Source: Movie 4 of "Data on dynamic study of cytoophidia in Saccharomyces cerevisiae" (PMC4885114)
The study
The authors film living budding yeast in which one of six proteins able to form cytoophidia (filamentous structures) is fused to GFP, then track the fluorescent structures and analyse their dynamics.

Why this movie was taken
It is the raw recording for one of the six proteins, Gdb1p (glycogen debranching enzyme). The cells come from the yeast GFP clone collection, were grown with shaking at 32 °C for 24 h to stationary stage, diluted in PBS and left as a single layer on a glass-bottom dish for 30 min. Single-channel confocal imaging (63X objective), room temperature, no drug treatment mentioned. The grey signal is Gdb1p-GFP; cell outlines are not separately marked. One panel, 1.29 s per recorded frame, about 10 min (printed clock 0.00 to 601.14 s). Scale bar 10 µm; pixel 0.162 µm. The movie was cropped and compressed.

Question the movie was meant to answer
How do the Gdb1p-GFP structures behave over time in living cells, and does this differ from one structure to another?

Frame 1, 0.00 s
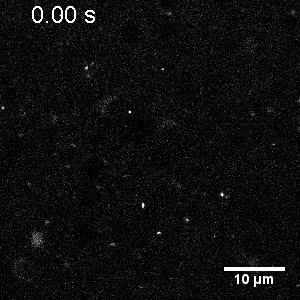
These are budding yeast starved into stationary phase, and the labelled protein, Gdb1p, is the debranching enzyme that trims glycogen's branch points so that phosphorylase can continue breaking the polymer down to fuel a quiescent cell. In other work, yeast nearing stationary phase stockpile glycogen, and many metabolic enzymes, CTP synthase best known among them, condense into filaments or foci that may store or regulate the enzyme. Whether assembly changes Gdb1p's activity cannot be read here; the recording probes how its assemblies move and persist, and whether they differ from one another.

At the start, Gdb1p-GFP is already concentrated into sparse, compact assemblies. Most are dots near the resolution limit, while one is a short rod about 1 µm long and another is slightly elongated, so short filaments seen end-on could be among the dots. Elsewhere the enzyme remains dispersed: a few cells show a faint haze or partial ring, probably cytoplasm surrounding a large vacuole that excludes the protein. Assembly therefore seems to vary between cells, although structures outside the thin confocal plane would be missed. With cell outlines unmarked, neighbouring foci, such as the bright dot with a dimmer companion, cannot be assigned confidently to one cell. Motion cannot yet be judged.

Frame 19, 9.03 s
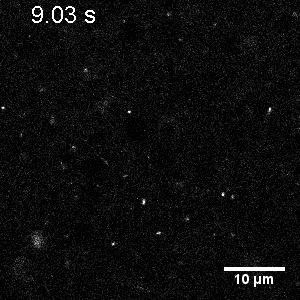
The Gdb1p assemblies already behave differently from one another within nine seconds. Several barely move, including the isolated bright dot near the middle, while the short rod shifts about 0.5 µm, mostly in the first 3 s, and then jitters in place. The dim companion wanders from roughly 0.8 to 1.6 µm away from its nearly stationary bright neighbour, fading and re-brightening as it goes. The diffusely labelled cell stays put, so these are probably movements within cells rather than drift of the whole layer.

Short, uneven steps fit passive jostling in crowded cytoplasm, with slower assemblies perhaps tethered or wedged beside a vacuole, though directed transport cannot be excluded. Near the right edge, an assembly flickers faintly before becoming a bright, elongated spot by 9.03 s, and another dot is lost within the first couple of seconds. Such rapid changes more likely reflect movement or rotation through the thin focal plane than assembly or disassembly, reinforcing that one frame undercounts assemblies.

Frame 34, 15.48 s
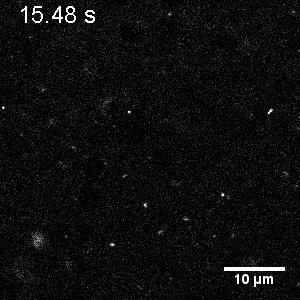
The Gdb1p assemblies are turning as well as shifting, which shows that at least some of the dots are short filaments. The right-edge assembly is the clearest case. It shows more of its length as a rod about 1 µm long and swings from nearly upright to roughly 45° over 6 s, while its centre barely moves. This supports the earlier reading that it rotated into the focal plane; growth in length is less likely, though not excluded. Two lower dots also become stretched by 15.48 s, one of them dimming as it does so, which is probably tilting too, but they are close to the resolution limit.

The dim companion drifts back to about 1 µm from its bright neighbour, mostly after 12.9 s, and nearly fades out. The two do not fuse. Another assembly creeps about 0.5 µm, while the isolated central dot stays fixed. Slow tumbling without net travel fits thermal motion in viscous cytoplasm, with the fixed dot probably anchored or confined.

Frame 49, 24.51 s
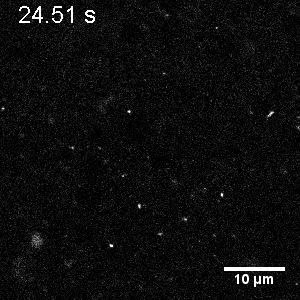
The right-edge Gdb1p filament rocks back and forth instead of turning steadily. It steepens toward upright by 18 s, swings over to lie flatter by about 22 to 23 s, then returns to about 45°, while its centre shifts only about 0.4 µm. These reversals fit thermal rotation in viscous cytoplasm and give no sign of a motor or flow turning it one way. It remains a little over 1 µm long, so there is no clear growth.

Another assembly, to the left of the bright dot, mostly jitters until 23.2 s, then moves about 0.6 µm in 1.3 s. It may have slipped free of a local confinement, such as the gap beside a vacuole, although one step cannot exclude transport. The central dot stays fixed. The companion brightens near its neighbour at 18 s and is lost by about 21 s. The neighbour gains no obvious brightness, so the companion more likely left focus than merged or dissolved.

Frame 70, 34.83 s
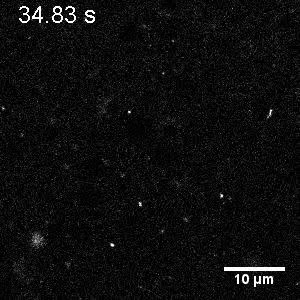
The right-edge Gdb1p filament continues its back-and-forth rotation, holding near 45° until about 28 s, then steepening to nearly upright by 33.5 s and leaning back slightly by 34.83 s. Its centre barely travels, as expected for thermal rotation within a confined volume. Its visible length approaches 1.5 µm and it looks kinked at 30.96 and 34.83 s. It may be flexing, or two short filaments may be joined, though movement during the laser scan could also distort it. The extra length is probably a flatter lie in the focal plane; growth is not excluded.

A fainter assembly on the left fades from about 28 s and is lost by 33.5 s, while one in the lower middle dims around 29.7 s, then partly recovers by 33.5 s. The recovery favours movement through focus over disassembly, and the steady diffuse cell argues against bleaching as the main cause. The central dot remains fixed, so the contrast between immobile and mobile assemblies persists.

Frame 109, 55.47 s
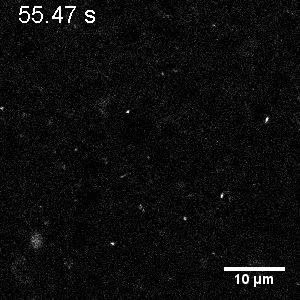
Individual Gdb1p filaments keep tumbling, but the right-edge one now also travels, and it does so along a curve. Its centre moves about 1.4 µm between 39 and 55 s, around the edge of a rounded, enzyme-poor area that is probably a vacuole. From about 27 to 60 s its long axis mostly lies along that edge. That amends the earlier picture of pivoting almost in place: the filament probably slides in the thin cytoplasm beside the vacuole, and part of its apparent rocking may come from following the curve. Slow diffusion along such a gap needs no motor, and other work found Glt1p filaments mostly at the cell cortex (PMC4920916). Its shortening to about 1 µm probably reflects tilt out of the focal plane, with no visible fragments to suggest breakage.

Another faint dot opens into a thin, dim rod about 1 µm long by 51.6 s and remains so at 55.47 s, as expected when a filament seen end-on spreads its fluorescence along its length. The companion reappears about 1 µm from its bright neighbour, stays near it from 38.7 to 51.6 s, then nearly vanishes again. This return argues against its earlier fusion or dissolution, and suggests confinement in the same cell or an adjoining one. The central dot still scarcely moves.

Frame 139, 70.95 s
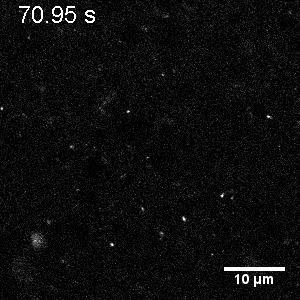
The right-edge Gdb1p filament makes its largest turn so far. It passes through upright by about 60 s, looks compact as it tips to the opposite side by 63 s, and lies nearly flat by 65.8 s, then holds that angle, while its centre moves only about 0.6 µm. It now lies across the edge of the enzyme-poor area instead of along it, so sliding beside a probable vacuole does not fix its direction. The compact phase suggests that part of the turn is out of the focal plane. A swing of this size followed by a pause still fits thermal tumbling, with no need for a motor.

A lower assembly dims and stretches at 56.8 s, shows as a short rod at 63 s, becomes compact and brighter by 65.8 s, then lengthens again, as a reorienting filament would. Two faint neighbouring spots give way to one by 63 s. They may have joined, but tilting or loss of one from focus is equally plausible.

The companion returns about 1.6 µm from its almost stationary neighbour, and a faint lower assembly brightens at 67 s, probably on entering focus. The central dot stays fixed.

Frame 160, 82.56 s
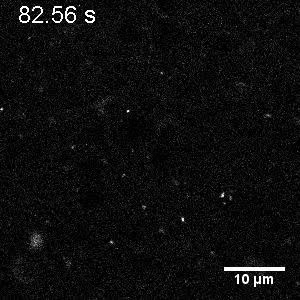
A lower Gdb1p assembly makes a brief excursion that separates movement through focus from real assembly. It is a dim smudge until about 73.5 s, appears as a bright short rod by 76 s, reverses its tilt within the next 1.3 s, then fades back to a smudge by 82.56 s. Gathering and dispersing enough enzyme in so few seconds seems unlikely, so a preformed filament probably dipped into the focal plane as it tumbled, although a second filament crossing the same spot is possible.

The right-edge filament keeps its nearly flat angle but becomes dimmer and more drawn out after about 80 s, and a lower bright dot fades late while shifting about 0.4 µm. The diffuse cell does not dim in step, which again favours axial motion over bleaching.

The companion lies about 1.3 µm from its neighbour, and a third faint spot shows beside them at 82.56 s. A similar dim spot appears in almost the same place at 72 and 77 s, so it is more likely a separate assembly flickering through focus than a fragment just shed. The central dot remains fixed.

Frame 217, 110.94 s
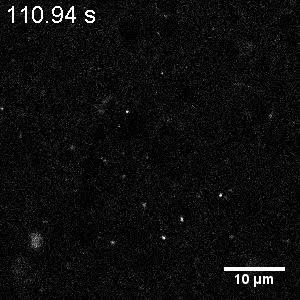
The Gdb1p filaments keep reorienting and slipping through focus. The right-edge one reverses its last big turn: it sharpens while nearly flat at 86 s, swings back to about 45° by 100.6 s, then fades to a faint, steeper smudge at 105.8 and 110.94 s. The diffuse cell does not dim with it, so axial movement or tilt is more likely than bleaching.

The lower assembly that earlier dipped into view returns more persistently, bright at most sampled times from 86 to 100.6 s. It slips about 0.7 µm by 103 s, almost vanishes at 105.8 s, and is bright again slightly farther along by 108 to 111 s. One filament stepping within its space explains this better than the arrival of another.

The companion shows as a short tilted rod at 91.6 s, so it too is probably a filament. It closes on its neighbour until the two look like a single bar at about 97 to 98 s, then they show as separate spots again by about 100 s. Brief contact, or overlap at different depths, therefore leaves no lasting join. The companion stays within about 1 µm until 104 s and fades, while a dim spot shows on another side, about 1.7 µm away, at 106 to 111 s. The central dot stays nearly fixed.

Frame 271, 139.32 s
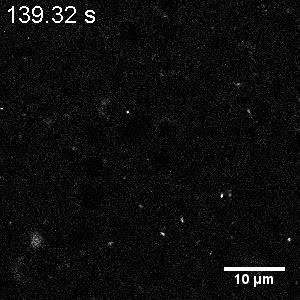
The right-hand Gdb1p signal changes sides, but a long journey by one filament is unlikely. The right-edge filament fades by about 116 s, and a short tilted rod about 3.6 µm away, across the same rounded enzyme-poor area, brightens and is clear at 134 and 139 s. A fainter assembly was already visible on that far side at about 10 to 45 s, while the right-edge filament was also in view. The new rod is therefore probably that second filament rising into focus as the first sinks.

The companion returns by about 121 to 126 s about 1 µm from its bright neighbour, then lies on another side by 134 s, about 1.5 µm away, and looks double at 129 to 139 s. Two assemblies are probably close together, although one bent filament is possible. The neighbour now looks slightly elongated, so it too is probably a filament, held in place. Another lower filament shrinks to a dot at 134 s and reopens as a tilted rod with little travel.

The farthest-left filament of the lower group was a compact, nearly flat spot until about 120 s; it now opens into a tilted rod without leaving its site. Confinement therefore appears to limit travel more than rotation. The central dot still shows neither.

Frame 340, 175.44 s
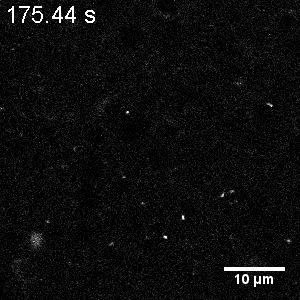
Two Gdb1p filaments occupy the right-hand region, on opposite sides of the rounded enzyme-poor area. The rod at the far side dims through 144 s as a bright spot appears about 3.8 µm away, near the right-edge filament's old track, by 148 s. Both are visible in some frames between 142 and 180 s, although the far one is faint. The right-edge filament moves about 1 µm farther round the edge and shows as a tilted rod by 170 to 175 s.

The companion passes from one side of its neighbour to another, staying about 1.2 to 1.7 µm away, and ends drawn out. The neighbour keeps both its place and its tilt, so not every filament here is free to turn. A third, dim spot, about 2.5 to 2.8 µm from the neighbour, is seen together with the companion, favouring a separate assembly. Two lower filaments shift only 0.5 to 0.7 µm, and the central dot stays fixed: mobility still differs among assemblies, without evident fusion.

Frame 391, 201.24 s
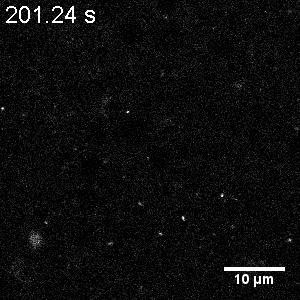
The Gdb1p trio on the right of the lower group now looks like three separate assemblies. The third, dim spot is seen together with both the companion and its neighbour until about 196 s, about 2.4 to 2.8 µm from the neighbour, which argues against a short-lived fragment. The companion sharpens at 187 s about 1.4 µm from its neighbour, then fades and is lost by about 199 s, while the third assembly stays in view and starts to drift toward the neighbour. The neighbour shrinks to a compact dot without gaining length or obvious brightness, so it probably tipped toward end-on while the companion left focus; fusion has no support.

In the right-hand region, the tilted rod disappears by about 180 s and a thin rod shows about 3.7 µm away, clearest at 187 to 191 s. This is the same exchange as before: one filament leaves focus and the one across the enzyme-poor area enters it.

One lower assembly shifts about 1 µm, roughly half of it in the last 5 s as it dims, whereas another only turns slightly. The central dot stays fixed, so differences in mobility persist.

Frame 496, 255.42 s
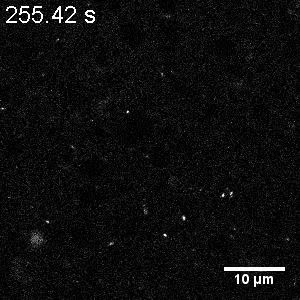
The Gdb1p assemblies remain distinct and keep slipping through focus. In the bright pair, the neighbour's partner is probably no longer the same filament: the third assembly drifts inward at about 199 to 207 s, just after the companion was lost, and from then on the partner could be either. Both pair members are dim at 210 s; the neighbour recovers first, at 218 s, and both are sharp by 227 s. A dim spot lies between them at several times from 220 s, so three assemblies still share this small space. The bright two stay about 2 µm apart until 246 s, before the partner approaches to 1.4 µm. The neighbour lengthens and shortens along a nearly constant axis, as tipping in depth would produce, and hardly travels. Repeated approach without joining suggests that proximity alone is not enough for fusion, or that a boundary between cells separates them.

A lower-group assembly is bright through 246 s, then gives way to one about 1.4 µm away, first a smudge and then a bright spot. A fainter spot lay near there beside it at 206 s, so a second filament may have come into view as the first left focus, rather than one filament breaking up. Another drifts about 0.7 µm, mostly after 237 s, brightening as it does so. A larger neighbour only rocks, and the central dot stays fixed, so differences in mobility now persist beyond four minutes.

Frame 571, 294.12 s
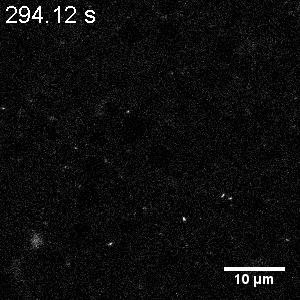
The Gdb1p filaments remain separate and differ in how firmly they are held. The companion, or whichever assembly now fills that place, swings round one side of its neighbour, 1.1 to 1.5 µm away, almost disappears at 280 s, then returns by 288 s. The neighbour stays at its site as a rod with an almost constant tilt, so it is held in direction as well as position. Even at their closest the two do not join, further evidence against spontaneous fusion on contact-scale approach, or for a barrier between them.

A lower filament holds its site for 25 s, alternating between compact and elongated, then becomes a drawn-out smudge by 288 s and is nearly lost. It probably tilted or left focus, since gradual dissolution would not explain the earlier steady brightness, though rapid disassembly is not excluded. The larger filament nearby stays bright and only rocks.

The central dot stays fixed but has been fading since about 225 s, and the diffuse cell has lost about a fifth of its signal over the same time. Because an assembly and dispersed enzyme fade together, some bleaching or a slow focus change is likely and need not mean loss of enzyme from the dot. Brief spots up to 5 µm from the pair suggest other assemblies crossing focus.

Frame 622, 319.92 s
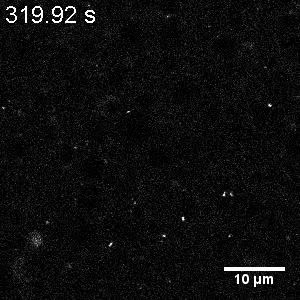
The pair of Gdb1p filaments makes its closest measured approach yet and still does not join. Their centres close from about 1.3 µm to 0.6 µm by 311 s, with two peaks still distinguishable, then separate to about 1.2 µm by 320 s. The companion shows as a tilted rod on the way in. Such reversible approach gives no sign of sticking, although the two may lie at different depths or on opposite sides of a cell boundary.

A lower spot returns near where a filament was nearly lost, dim at 298 s and bright from 311 s. If it is the same filament, leaving focus explains its earlier loss better than disassembly. Another spot brightens at upper right within about 4 s, also probably on entering focus.

The central dot recovers its brightness and looks drawn out at 320 s without travelling. It may be a filament that is held in place but able to tilt, which would amend the view that it does not rotate.

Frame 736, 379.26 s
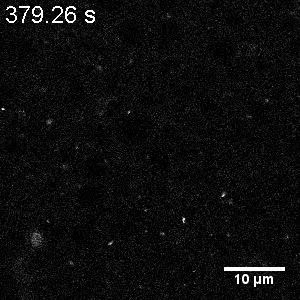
The Gdb1p filaments still turn more readily than they travel, and the bright pair again comes close without joining. Its centres narrow from about 1.4 µm at 330 s to 0.9 µm at 358 s, then part to 1.4 µm by 369 s. The companion is a faint smudge at 379 s while its neighbour, barely displaced, lies as a tilted rod. Separate peaks throughout give no sign of fusion.

A lower filament rocks from tilted rod to compact dot by 349 s and back to a dimmer rod, as end-on tilting would produce. The upper-right filament fades into a thin, drawn-out form at 330 s, sharpens again, then moves about 0.7 µm between 359 and 369 s before dimming. Its recovery favours reorientation over disassembly.

On the left, a broader, hazy Gdb1p spot grows more distinct after 330 s. This slow emergence could be gradual assembly, but an out-of-focus structure rising toward the plane is at least as likely. The central dot dims and returns compact at its old site, which supports tethered tilting or small axial movement.

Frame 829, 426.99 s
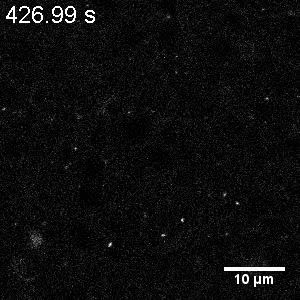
The Gdb1p filaments keep turning while their positions stay largely constrained, and the bright pair now moves apart. Their centres widen from about 1.7 µm to 2.5 µm by 419 s and stay there. The companion nearly vanishes at 404 s, returns as a steep rod at 410 s and lies almost flat at 419 s, while its neighbour barely travels. If this is still the companion and not the third assembly seen earlier at a similar distance, the pair's repeated approaches left no lasting link between them.

A lower filament brightens from a smudge to a compact spot by 387 s, almost fades at 410 s, then shows as a flat rod at 419 s, all within about 0.3 µm. Losing and regaining signal at one site suggests tilting through focus by a held filament. Its brighter neighbour shortens from an upright, two-lobed form to a dot after 387 s without shedding visible fragments, so end-on rotation is likelier than breakage.

The hazy left spot fades almost completely, weakening the case for gradual assembly, though dispersal is possible. The central dot stays fixed but dims again.

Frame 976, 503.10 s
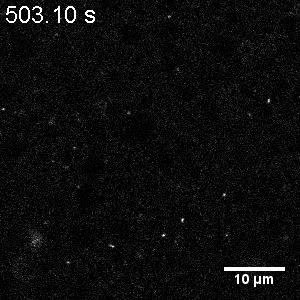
The bright pair's Gdb1p companion sinks out of sharp focus but does not disappear, which argues against fusion. It was about 2.6 µm from its neighbour at 431 s, dims abruptly by 436 s, then flickers on as a faint spot 2.5 to 3.1 µm away, clearest at 472 to 475 s and 488 s. The neighbour stays at its site with a nearly constant tilt, and neither lengthens lastingly nor brightens. Together with the earlier close passes, this suggests that the companion moved a little deeper or tilted.

A lower filament keeps the slant it took up at about 125 s until 490 s, apart from brief compact views such as at 477 s. It then tips to the opposite slant by 503 s while shifting only about 0.4 µm. A hold of about six minutes ended within some 10 s looks more like release from a tether or a tight pocket than steady tumbling, although one event cannot show what held it. Another becomes visible as a small rod by 440 to 466 s and fades by 503 s.

The upper-right one brightens by 440 s and ends nearly upright, moving only within a short stretch of the enzyme-poor area's edge. The central dot flickers at its old site but stays much dimmer than at the start.

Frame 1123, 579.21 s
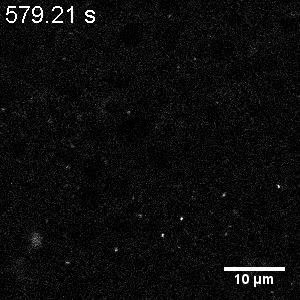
The Gdb1p filaments keep slipping through focus, and the right-hand region again shows both of its filaments at once. The right-edge one lies near upright at 503 s, tilts into a rod by 516 s and fades between about 530 and 540 s. The other, about 4 µm away across the enzyme-poor area, is dimmer and visible with it through much of this time, then shows alone as a faint tilted rod before fading. Both occupied sites have recurred since the first minute, which supports two filaments over one traveller.

In the bright pair, the companion still flickers faintly 2.5 to 2.9 µm from its neighbour at 517 to 541 s, and traces remain to about 579 s, so it has not fused. In the lower group, a different spot brightens about 2.6 µm from a held filament from about 511 to 549 s, then fades, probably on crossing focus. The filament that has just reversed its slant shifts about 1 µm by 516 s, then stays near its new site while dimming and recovering. Its release thus frees it to travel as well as turn, though only for a short distance.

At lower right, a new assembly sharpens from about 529 s, drifts about 1.3 µm by 567 s while fading and sharpening, and stays in view. The central dot and diffuse cell stay in place, so mobile and held assemblies still coexist after nearly ten minutes.

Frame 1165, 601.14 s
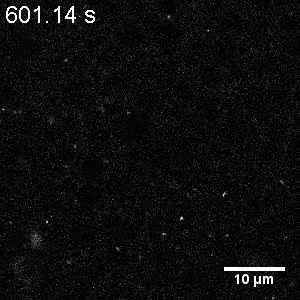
Over its last 22 s, the Gdb1p population keeps the same mix of held and mobile assemblies. The assembly that appeared at lower right in the last minute or so, not the filament followed earlier at the right edge, is compact and bright at 579 s, fades within 3 s, is lost at 586 s, then returns within a few seconds as a tilted rod, ending about 0.9 µm from its starting point. Tilting and drifting through focus explain this better than disassembly and rebuilding within seconds. The pair's bright neighbour scarcely travels and keeps its tilt, but looks slightly kinked by 601 s, which could be flexing or two joined filaments.

A lower filament dims, brightens again at 596 s and flattens into a smudge, all within about 0.3 µm, while the bright dot beside it stays put. The central dot flickers at its old site, at less than half its starting brightness. The diffuse cell has also lost about a third of its signal, so some bleaching or slow focus change probably contributes to the general dimming. It forms no visible filament, so assembly state looks stable over ten minutes. Individual differences therefore seem to lie in confinement or tethering, with thermal motion sufficient to explain the rest; no clear fusion, fission or directed transport was seen.

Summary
In these stationary-phase yeast, much of the visible Gdb1p, the enzyme that debranches stored glycogen, sits in compact foci and rods about 1 µm long, already present at 0 s. One bright cell keeps a diffuse signal throughout and forms no visible filament; a few dimmer cells also look diffuse. The assemblies jitter, tilt and slip through focus, but most stay within 1 to 2 µm. The right-edge filament rocks, turns over at about 60 to 66 s, and moves along the edge of a rounded enzyme-poor area, probably a vacuole. A second, dimmer filament sits across the same area and is seen with it from about 10 s onward, so the signal's changes of side need no fast traveller.

A lower-right group holds a bright filament and at least two fainter ones. They pass within about 0.5 to 0.7 µm at 310 to 311 s and part again. The companion dims at about 436 s but stays faintly visible, 2.5 to 3.1 µm away, to about 579 s, so no fusion is supported. The central dot keeps its site to 601 s but loses more than half its brightness, and the diffuse cell loses about a third. Some bleaching or slow focus change therefore adds to the reversible fading caused by tilt and axial movement.

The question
The movie answers this partly. Gdb1p structures persist, tilt and move over short distances, and they clearly differ. The central dot stays within about 0.3 µm of its starting point. The pair's bright neighbour hardly travels and, after the first minute, keeps nearly the same tilt to the end, while its companions range around it. One lower filament holds its slant from about 125 to 490 s, then flips and shifts about 1 µm within some 25 s. The right-edge filament turns and travels most. In other work, six kinds of yeast enzyme filament, Gdb1p included, showed confined sub-diffusion with no sign of motors (PMC4920916), and the motions here fit that.

No clear growth, fusion, fission or directed transport was seen. Thin focus, unmarked cells and interrupted tracks prevent firm lifetimes, true three-dimensional speeds or proof that the differences are intrinsic to the structures.

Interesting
1. Some filaments are held in direction as well as place for minutes, and one is then released abruptly. They may be tethered, wedged beside a vacuole, or caught in stiff cytoplasm; in other work, starved, acidified yeast cytoplasm becomes solid-like (PMC4850707). I am fairly confident of the behaviour, but not of its cause. Fast three-dimensional imaging with vacuole and membrane markers, with and without actin disruption or energy depletion, would test this.

2. The right-edge filament follows the curved edge of an enzyme-poor area, mostly lying along it at 27 to 60 s but across it at 60 to 90 s. The thin cytoplasm beside a vacuole may guide its travel without fixing its direction. This is clear for one cell only; a vacuole dye would settle it.

3. Close approaches leave no visible link, and some rods look kinked. This could mean low stickiness, a boundary between cells, or assemblies organised by glycogen. Confidence is low. Membrane labelling would settle the boundary; imaging Gdb1p in cells lacking glycogen synthases, with correlative electron microscopy, would test glycogen dependence and the kinks. An earlier screen saw Gdb1p only as foci (described in PMC4920916), so its short rods deserve that closer look.

